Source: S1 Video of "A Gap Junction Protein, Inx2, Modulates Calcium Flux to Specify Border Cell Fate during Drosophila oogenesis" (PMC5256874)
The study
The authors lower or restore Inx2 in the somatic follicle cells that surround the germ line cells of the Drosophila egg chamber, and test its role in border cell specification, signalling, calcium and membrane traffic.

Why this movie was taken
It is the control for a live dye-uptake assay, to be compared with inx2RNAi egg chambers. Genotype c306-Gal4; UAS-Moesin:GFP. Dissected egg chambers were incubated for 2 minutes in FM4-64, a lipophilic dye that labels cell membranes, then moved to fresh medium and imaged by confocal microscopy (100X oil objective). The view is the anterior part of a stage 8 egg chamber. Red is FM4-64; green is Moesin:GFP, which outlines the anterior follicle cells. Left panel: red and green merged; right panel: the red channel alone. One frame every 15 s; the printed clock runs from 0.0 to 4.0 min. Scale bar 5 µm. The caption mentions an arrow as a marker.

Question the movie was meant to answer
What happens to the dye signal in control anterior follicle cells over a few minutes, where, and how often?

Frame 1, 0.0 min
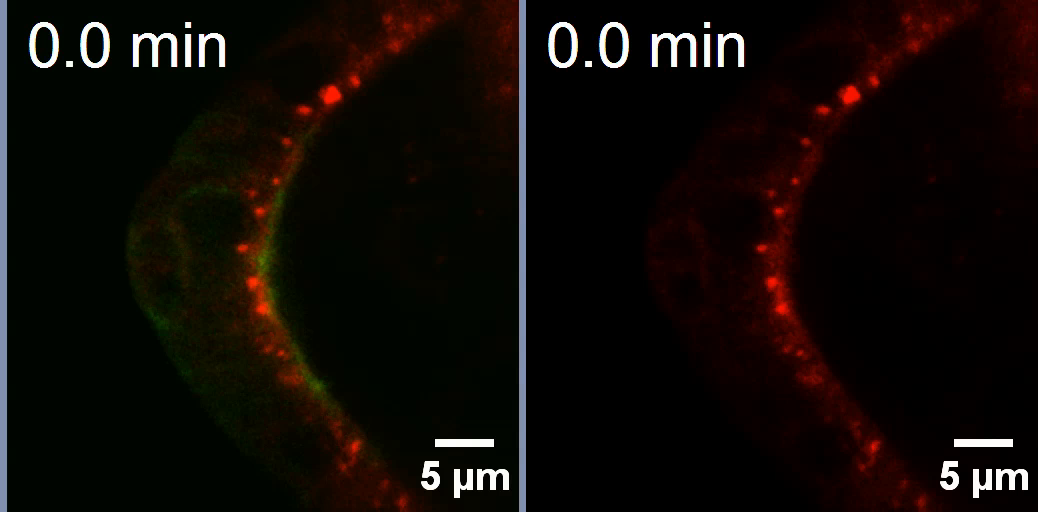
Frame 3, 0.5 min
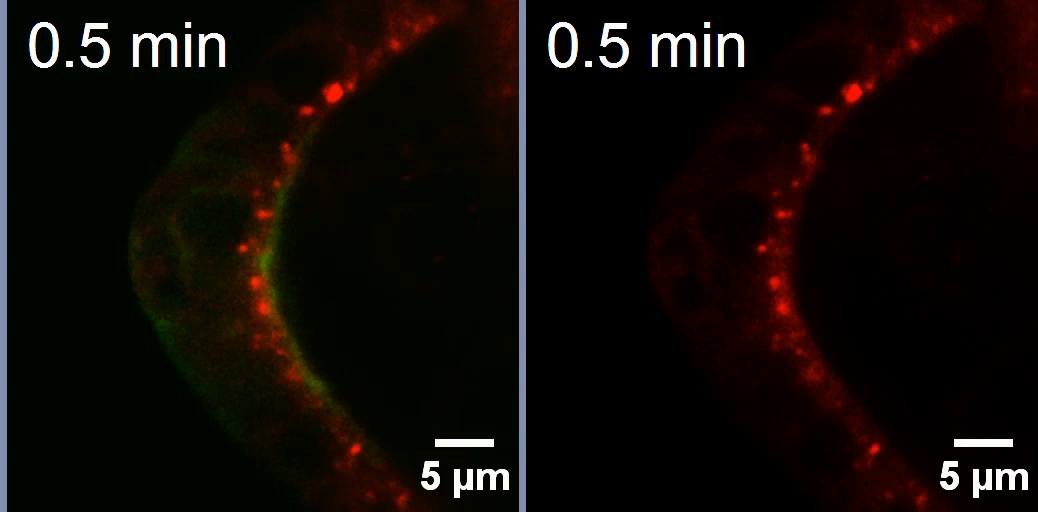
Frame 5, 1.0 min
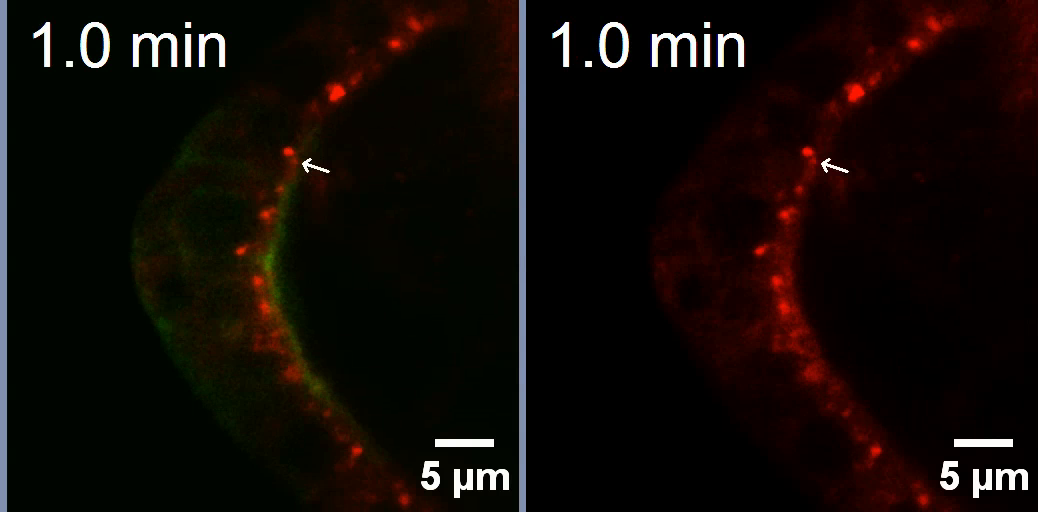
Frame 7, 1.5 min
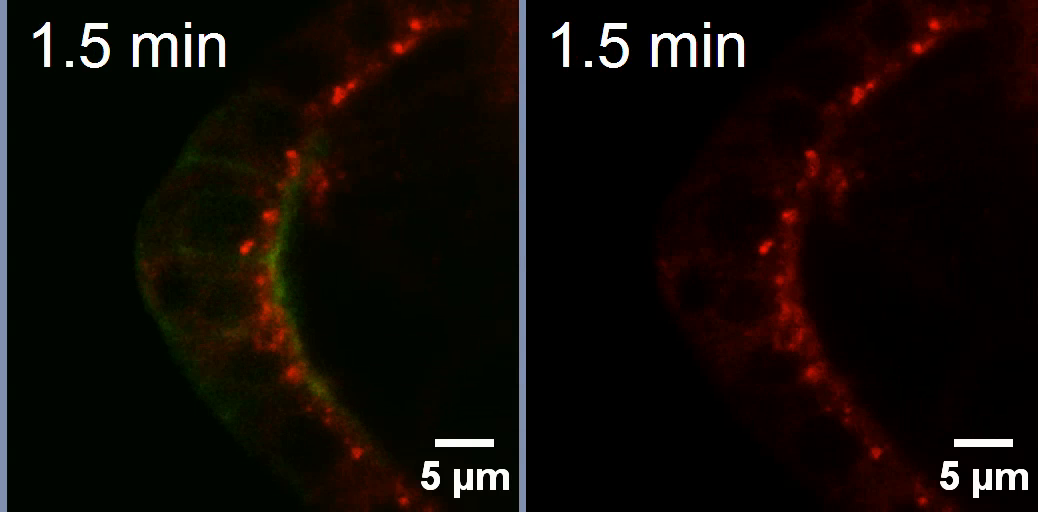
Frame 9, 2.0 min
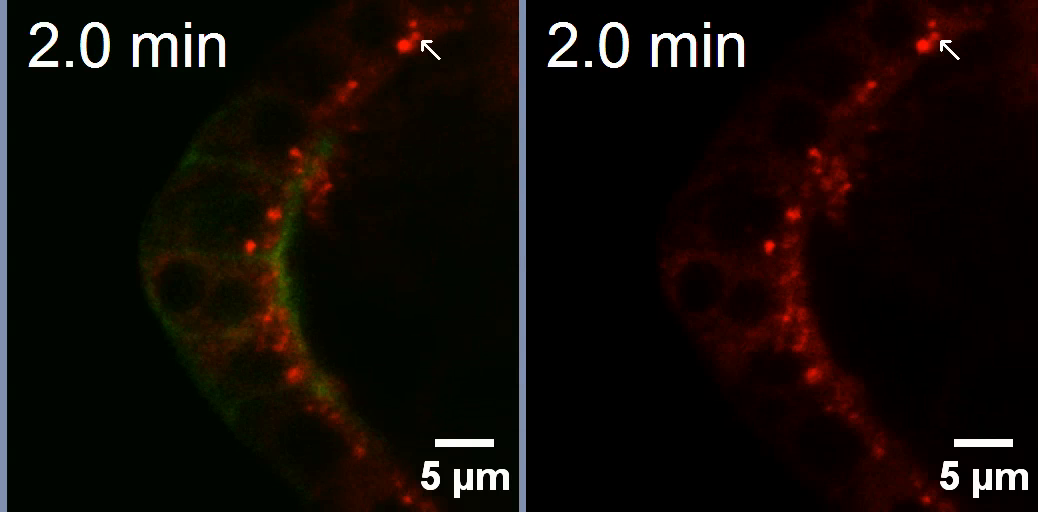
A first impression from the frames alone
Dye is retained almost only on the apical side, although the basal side faces the dye bath. Seen: bright FM4-64 compartments line the germ line-facing apical cortex from 0.0 to 4.0 min. The basal surface and most lateral borders carry little dye. Established: the basal side of this epithelium faces the medium, and FM dyes wash off exposed outer membrane more easily than they leave internalised membrane. Inference: within the 2 min incubation and the transfer, dye either passed between follicle cells into the narrow space next to the germ line and was taken up apically, or entered basally or laterally and was quickly carried to the apical side. Dye trapped in that narrow space could also remain after the wash, supplying later puncta or mimicking some of them. The notes describe the apical bias but not the route, and the route matters for the Inx2 comparison: reduced dye access to the apical space would look like reduced endocytosis.

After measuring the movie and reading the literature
Bright dye spots gather near the germ line
In one control fly egg chamber dipped briefly in a membrane dye, 245 of 299 bright dye-spot detections inside the follicle cells lay in the third facing the germ line and one in the outer third; how the dye got there was not filmed.

No movie in this paper films dye loading, and none uses a tracer, dye stripping or a dynamin block. The route by which dye reaches the apical side is therefore untested. What can be checked is where the dye is.

Follicle cells turn their basal side to the medium and their apical side to the germ line. In the single control chamber, bright dye spots nevertheless sit apically. After removal of hits on drawn arrows, 245 of 299 detections were in the apical third and one in the basal third. Linked over time, this is 55 of 68 tracks. The thirds have equal area, and bright spots implanted basally were all recovered. The main dye peak lies about 1 um inside the Moesin:GFP ridge, beneath the apical cortex, with a shoulder reaching the ridge.

The first reader's wording is too strong. The bias weakens with fainter spots: basal detections rise from 1 of 299 to 66 of 674 and 243 of 1127 as the threshold falls, the last probably including much noise. Diffuse dye fills the cells, and the outer third has about one quarter to two fifths of the apical brightness. No bright basal rim is seen, and lateral borders carry at most faint dye.

The bias repeats more weakly in the one inx2RNAi dye movie, 93 of 150 detections and 25 of 39 tracks, and is not evident in S11. S11 does show dye on membranes between nurse cells at its first frame, as S6D Fig does, so in that chamber dye had passed the epithelium. Those membranes then fade. The upper epithelium also dims and the image of the epithelium changes, so the fade is not a clean wash-out.

My inference, at about 50%, is passage between cells and apical uptake. Reports that the occluding junction is complete only at stage 11 fit this; absent or small gaps between anterior cells at stage 10 caution against large openings. Fast transport from the basal side before filming remains open, as does entry from several sides. During imaging, apical dye does not build up in the RNAi movie; focus change spoils this test in the control.

The concern that poor access could mimic poor endocytosis is sound but untested. Summed dye in the RNAi chamber is close to, though below, the control, and display settings are unknown.

The paper already marks new vesicles 'at the apical end' and does not, in the passages read, discuss the route. What is left is a depth count and a control worth doing: film dye addition with an impermeant tracer in both genotypes.

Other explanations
1. Basal or lateral uptake, then fast carriage to the apical side before filming (25%). For: the 2 min loading and transfer are unseen; faint basal spots exist at low thresholds; dynamin-mediated transcytosis of Notch to the apical membrane is cited for follicle cells. Against: 1 of 299 bright basal detections in S1, 8 of 150 in S2, and no apical gain during imaging. Neither excludes it.
2. Entry from several sides, with bright spots marking where large endosomes sit (20%). For: diffuse staining everywhere, the dependence on threshold, the weaker bias in S2 and S11. Mixed: Clc:GFP and Dome:GFP vesicles are only about 20% and 34% 'apical' in controls, but that definition requires contact with the apical membrane, so it is not comparable with my thirds.
3. Dye trapped in the apical space mimicking puncta (5% as main cause). Against: red peak about 1 um inside the green ridge. For a minor share: ridge red of 78 and the germ line side cluster.
4. Focus or display artefact: rejected for bright puncta, not for the S1 time trend, whose sign differs by region (rho -0.90 top, 0.95 bottom).
5. Reduced access explains the inx2RNAi effect: untested. Summed red in S2 (10.3-11.6) is close to but below S1 (11.1-15.4), and basal dye is not lower; display settings are unknown, n = 1 each.

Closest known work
Nearest: PMC5256874 (opened), the source: same movie, apical new vesicles named and counted. What is left is the count by depth and the question of route, which stays untested.
PMC8495938 (opened): follicle septate junctions mature by stage 11, with an intact barrier then cited. Same tissue; no FM dye.
PMC13741950 (opened): 10 kDa dextran and CellMask in living stage 10 follicles; gaps absent or small between stretched and anterior cells. Same question of passage between cells, other stage and larger probe; it speaks against large open gaps anteriorly.
PMC3937027 (opened): Notch vesicles near the apical surface of awd mutant follicle cells; transcytosis cited. Cargo, not dye.
PMC2631599 (opened): Lucifer Yellow injected into the oocyte; gap junction coupling, not outside access.
PMC8330916, PMC11003677 (FM4-64 in yeast) and PMC10898735: opened; no FM dye assay of follicle cells in the passages searched.
No paper mapping FM4-64 entry into anterior follicle cells turned up in 10 title-and-abstract searches; this is not proof of absence.

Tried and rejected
Saturation, blindness to bright basal spots, mask choice and recounting as causes of the bias: rejected. Drawn arrows did add 8 false hits, now removed. 'Dye almost only apical': rejected for diffuse dye and for faint spots. S11 fade as clean wash-out: not supported. Genotype difference in polarity: dropped as a claim. Build-up of apical dye during imaging: not seen. The S11 depth profile and the lateral lines are too rough to carry weight.

